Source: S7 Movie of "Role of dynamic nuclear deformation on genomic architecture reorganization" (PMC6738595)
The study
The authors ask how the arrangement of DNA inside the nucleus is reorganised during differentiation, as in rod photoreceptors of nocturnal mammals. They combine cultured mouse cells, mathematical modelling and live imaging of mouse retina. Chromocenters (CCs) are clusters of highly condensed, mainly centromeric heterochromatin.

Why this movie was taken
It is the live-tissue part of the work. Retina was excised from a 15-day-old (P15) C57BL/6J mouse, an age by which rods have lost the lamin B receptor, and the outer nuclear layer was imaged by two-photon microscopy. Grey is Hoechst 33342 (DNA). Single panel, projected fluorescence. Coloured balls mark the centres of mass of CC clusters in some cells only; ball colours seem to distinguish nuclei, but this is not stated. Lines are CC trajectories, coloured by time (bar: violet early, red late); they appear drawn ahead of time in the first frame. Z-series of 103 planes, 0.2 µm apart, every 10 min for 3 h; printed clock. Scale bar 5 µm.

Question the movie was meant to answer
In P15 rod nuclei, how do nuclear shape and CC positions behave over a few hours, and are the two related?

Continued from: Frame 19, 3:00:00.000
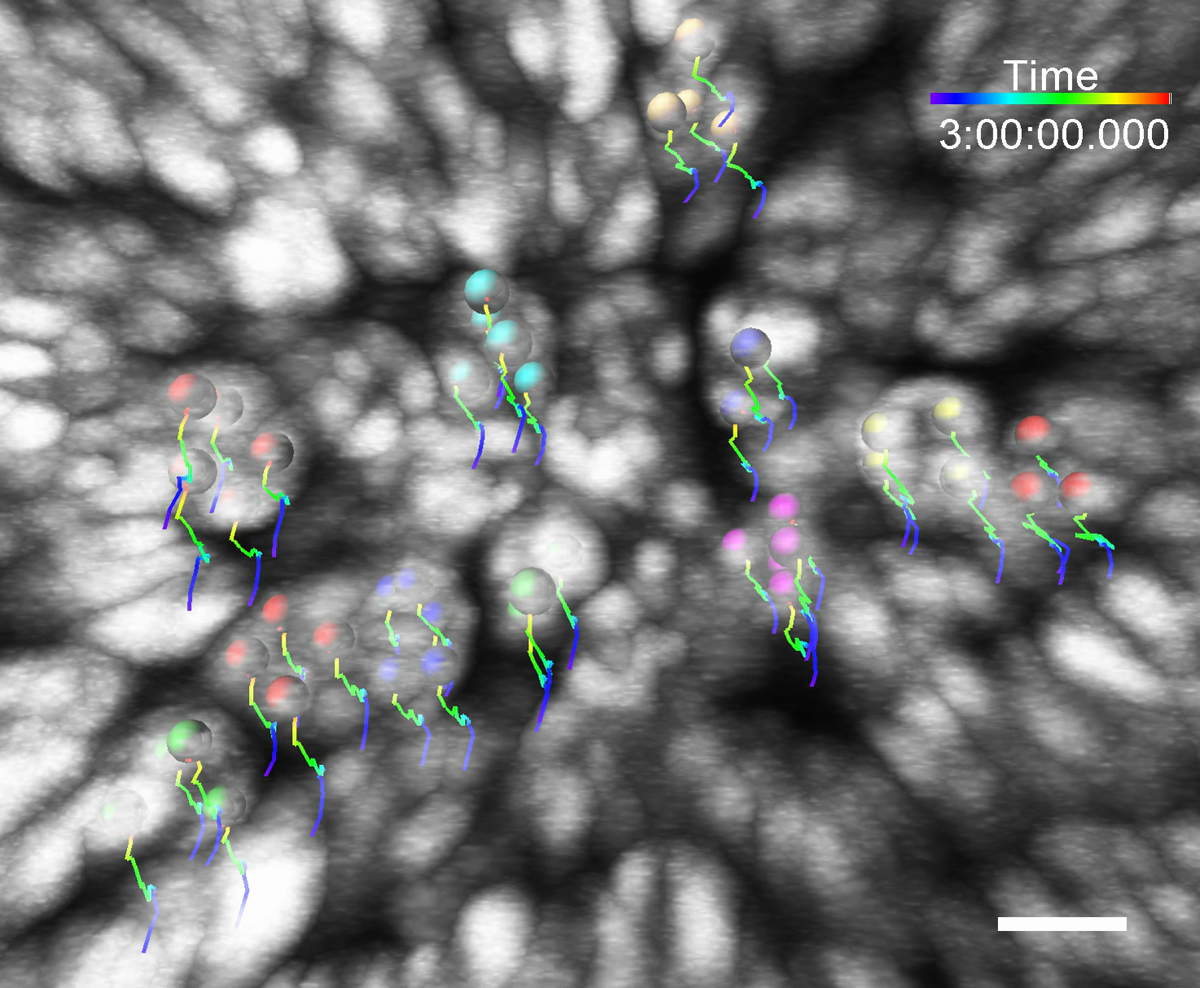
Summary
Lamin-anchored heterochromatin keeps chromocenters near the envelope in most cells. Mouse rods lack lamin A/C and lose the lamin B receptor, and over weeks their chromocenters gather centrally (PMC10600220, PMC6974353), but free clusters must still meet. At P15 the marked rods are partway there, with up to five separate clusters, and I saw no fusion in three hours. The marked clusters seem to be those followed throughout, so fusions elsewhere could be missed.

Much of the motion is uneven drift of the explant: fast to 0:30, hesitant to about 1:40, then in bouts to 3:00. Inside nuclei, some spacings reverse, as between the lower clusters of the column-like group, which suggests confined motion in crowded chromatin.

Other changes accumulate. In the four-cluster lower-left nucleus, the longest separation falls from about 4.4 µm to 3.8 µm at 1:00, 3.6 µm at 1:30, 3.3 µm at 2:30 and 3.2 µm at 3:00. In four nuclei one pair closes by about 0.6–1.1 µm, while elsewhere clusters part by up to 0.5 µm. Clusters can therefore be persistently repositioned within hours, although merging probably takes longer.

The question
The movie answers partly. Chromocenter positions change: some nuclei keep their arrangement, others turn, and some separations fall by 0.5–1 µm (compare 0:00, 1:30 and 3:00). Outlines can be followed in only a few well-isolated nuclei. The one at the upper left of the central gap and the one beside the far-right nucleus keep nearly constant areas. The large left nucleus narrows across the drift from about 6.2 to 5.5 µm by 2:00 while its clusters draw together in that direction. This suggests that shape and position change together, but its border with a neighbour is faint.

Three nuclei at the lower left and far right shorten by about 20–30% along the drift, more than the roughly 4% shortening of the surrounding field, so shared compression alone does not explain it, although compression near the lower-left one is stronger. Nearer clusters also travel further than deeper ones, by about 0.7–1.2 µm in five nuclei, which points to tissue shear or nuclear rolling. The pair beside the central gap instead lengthens by about 0.6 µm (1:30 to 2:30), then partly returns. This is compatible with shape changes moving chromocenters, but does not demonstrate it. Segmented three-dimensional nuclei would be needed.

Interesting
1. In the five-cluster nucleus beside the bright central one, the upper pair closes from about 2 µm at 1:00 to 0.9 µm at 3:00, while the lower pair stays near 1.7 µm apart and the outline shows no matching change. The pair may be approaching fusion. Confidence is moderate, since depth could hide their separation. Measure three-dimensional distances and follow the pair for longer.

2. The left nucleus's clusters turn together by roughly 15–20°, mostly after 1:00, but not rigidly: its two uppermost clusters also close from about 2 to 1.2 µm. Cytoskeletal forces may rotate it, or neighbours may squeeze and roll it. Confidence is moderate for turning and low for cause. Track envelope and chromocenters together, with and without actin, microtubule or motor inhibitors.

3. Marked neighbours differ: the five-cluster nucleus is dim with discrete spots, while the one beside it is bright and compact (clearest at 2:30 and 3:00). Rods may invert asynchronously, or cell types may be mixed. Confidence is low, because dye uptake and depth also alter brightness. Combine a rod reporter with lamin B receptor and histone-mark staining.

